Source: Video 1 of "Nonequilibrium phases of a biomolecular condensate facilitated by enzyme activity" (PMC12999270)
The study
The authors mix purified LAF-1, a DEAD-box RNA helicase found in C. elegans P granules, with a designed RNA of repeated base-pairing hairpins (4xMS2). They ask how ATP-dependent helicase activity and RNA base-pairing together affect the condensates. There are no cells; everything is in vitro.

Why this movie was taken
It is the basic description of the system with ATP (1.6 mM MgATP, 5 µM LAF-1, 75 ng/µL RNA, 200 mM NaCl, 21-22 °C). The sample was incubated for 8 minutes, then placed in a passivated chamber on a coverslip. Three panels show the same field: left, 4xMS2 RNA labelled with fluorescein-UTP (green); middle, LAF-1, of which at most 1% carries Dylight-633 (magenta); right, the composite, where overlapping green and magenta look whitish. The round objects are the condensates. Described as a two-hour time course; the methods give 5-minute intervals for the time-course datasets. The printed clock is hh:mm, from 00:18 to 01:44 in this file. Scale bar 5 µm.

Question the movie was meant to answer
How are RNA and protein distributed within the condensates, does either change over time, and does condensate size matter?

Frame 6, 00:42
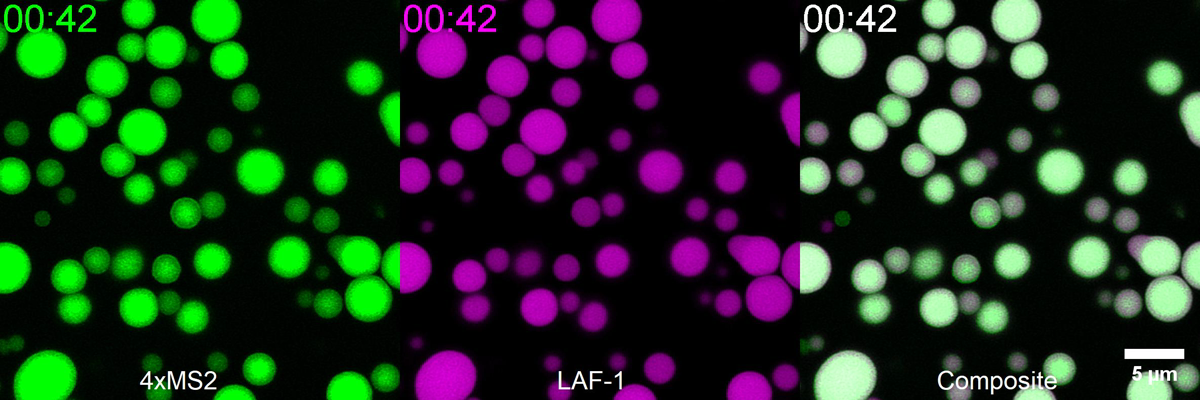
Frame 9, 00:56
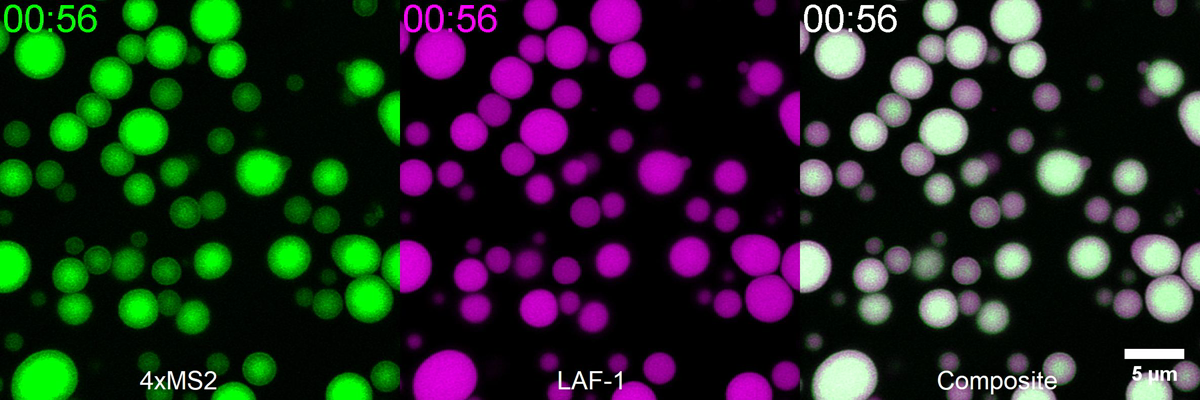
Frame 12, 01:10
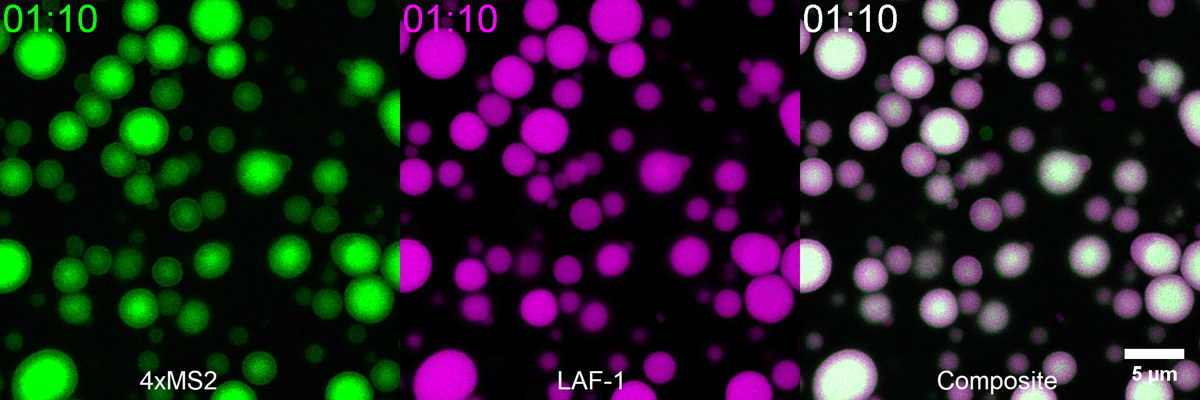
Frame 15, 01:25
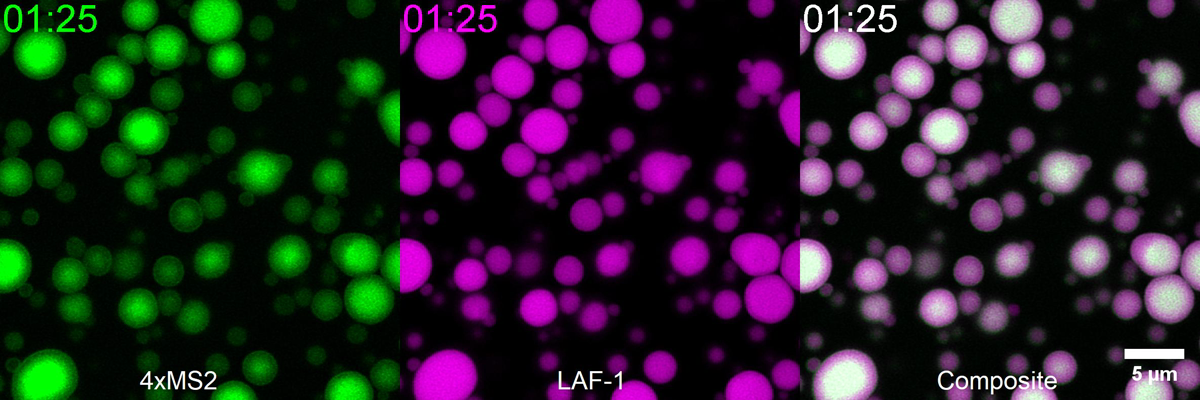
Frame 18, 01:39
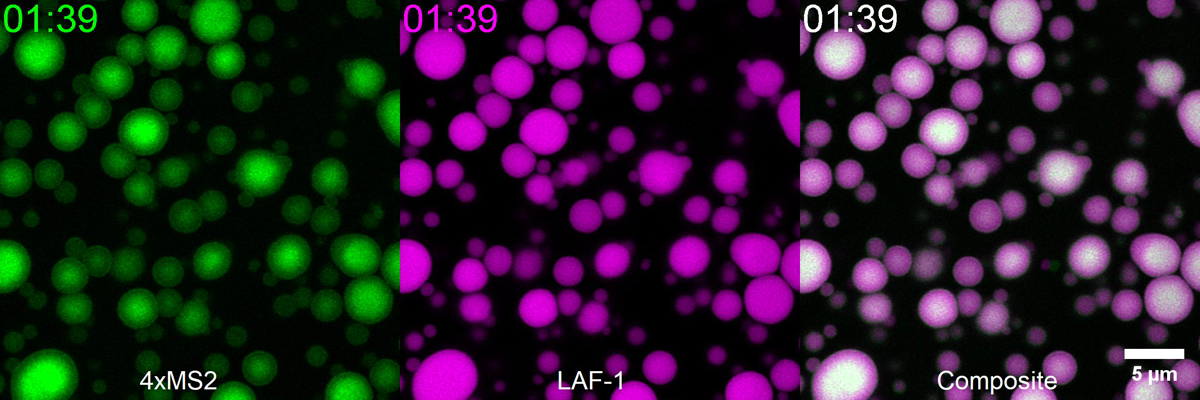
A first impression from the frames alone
A thin RNA-rich rim surrounds an RNA-poor margin, giving a profile that is not monotonic. Seen: these condensates have an RNA-brighter outline, then a dimmer margin, then in some a brighter centre. The rim is visible as early as frame 5, fades slowly and is not matched by an obvious LAF-1 rim. Simple outward diffusion from a droplet should give its lowest RNA level at the edge, so a separate population held at the interface is needed if the rim is real. Inference: RNA may adsorb or rebind at the surface, released fragments may pair there, or RNA may act as a surfactant-like layer that also slows coalescence. A small channel mismatch in size could add to it but would not produce a local maximum inside a single channel.

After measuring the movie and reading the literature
RNA rim on droplets, already reported by authors
In 9 of 51 measurable tracks of these protein-RNA droplets, a thin RNA-rich rim with no matching protein rim repeatedly shows at the edge while the RNA fades; the authors already report this RNA shell.

No test here shows what makes the rim. Folding, fragments, rebinding and effects on coalescence are all untested, and unprocessed data are not available. What can be checked is whether the rim exists and whether it is known.

It exists, in a minority of droplets by a strict test. In 9 of 51 measurable tracks, RNA fluorescence repeatedly peaks at the edge, dips just inside and rises again toward the centre. LAF-1 does this in 0 of 704 profiles. In the three largest examples, about 1.2 to 1.4 um in radius, the edge stands 6-10% above the trough. A weaker fit favours a shell in 101 of 204 green profiles and 3 of 204 LAF-1 profiles. Monotone simulated gradients never produce an edge peak; a shell can, and defocus removes it. Droplets showing the peak do have sharper LAF-1 edges, but only 5 of the 13 sharpest pass, so focus is not the whole story and I cannot claim that every droplet has a shell. Video 2's single droplet repeats it.

The first reader was partly wrong on timing and extent. Frame 5 is display-saturated in the droplet named; that droplet is marginal at frame 6 and passes from frame 11, and its partner never passes. One of 21 measurable tracks passes by 00:51.

Airyscan processing probably makes the rim easier to see, as the authors' processing series shows no clear rim in the unprocessed panel. It is unlikely to be the sole cause, because spinning-disk images show stronger rings. A channel size mismatch of about 1.3 px is real but cannot make a peak within one channel.

The source paper already reports this. It describes an RNA shell at the droplet periphery after two hours, plots it in Fig. 3d, shows rings in Fig. S9a and obtains a shell at once from pre-folded RNA in Fig. S7. Its idea, folded RNA excluded from the interior, is the best available explanation, though inferred. A similar RNA shell is known for hairpin RNA with coat proteins (PMC9649756).

What remains is small: the paper dates the shell to two hours and its averaged profiles do not show it, whereas this movie shows it in one droplet by 00:51 and three by 01:06. Whether it is a pool through which RNA leaves is unsupported: across 23 tracks the fading of the rim and of the centre is uncorrelated. This is an ordinary, already reported feature.

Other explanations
1. Airyscan or sharpening overshoot: Fig. S9c shows no clear rim unprocessed and a rim at strength 6.7, so it probably affects visibility. Against: 0 of 704 LAF-1 maxima (longer wavelength makes this an imperfect control), and strong rings without Airyscan on a spinning disk. Raw data for this movie are not available, so the first reader's 'raw unsharpened' test cannot be run. Sole cause ~7%; contributing ~40%.
2. Channel size mismatch: green radius ~1.3 px larger, shift ~0.2-0.4 px; cannot make a maximum in one channel. <2%.
3. Curvature or out-of-focus light: no maximum in simulation, though concave profiles off focus gave small false shell amplitudes (S up to 13). ~3%.
4. RNA fragments, or RNA rebinding from solution: no size or second-colour data; untested. ~25%.
5. Surfactant layer slowing coalescence: untested; I did not count coalescence against rim status. ~10%.
6. Bleaching: no reason to leave a ring in one channel. ~1% (inference).

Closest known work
Nearest, opened: PMC12999270 (the source): same shell, system and conditions, dated to the end of 2 h. Left as new: only that in this movie one droplet shows it by 00:51 and three by 01:06. PMC9649756 (opened, passages): hairpin RNA with phage coat proteins, RNA as a dense shell round a protein interior; differs in being gel-like granules with specific coat-protein binding and no helicase. PMC11276000 (abstract only): aging condensates with an RNA-rich core and RNA-depleted fluid shell; matches the core, opposite at the edge. PMC12424167 (abstract only): says some proteins and RNAs localise to condensate interfaces; its data are amphiphilic RGG proteins. PMC8316449 (abstract only): simulated surfactant clients conserve droplet size. PMC11326260 (preprint of the source): could not be opened.

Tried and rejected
LAF-1-mask profiles blurred the rim because the green edge lies ~1.3 px outside; the green edge was then fitted separately. Free-width shell fits were degenerate, and that run hit its time limit at frame 18, so fixed-width fits were used. Results against my reading: shell strength did not depend clearly on green edge width (rho -0.14, p 0.06); 42 of 51 tracks and 8 of the 13 sharpest fail the strict test; rim and centre fading do not correlate; in 15 of 23 tracks the rim does not fall more than the centre, and in 4 of 23 it does not fall at all. My earlier statement that the rim fades in step with the centre held for A-C and for the medians, not across tracks. Concave simulated profiles give small false shell amplitudes. Onset before frame 6 is not measurable.

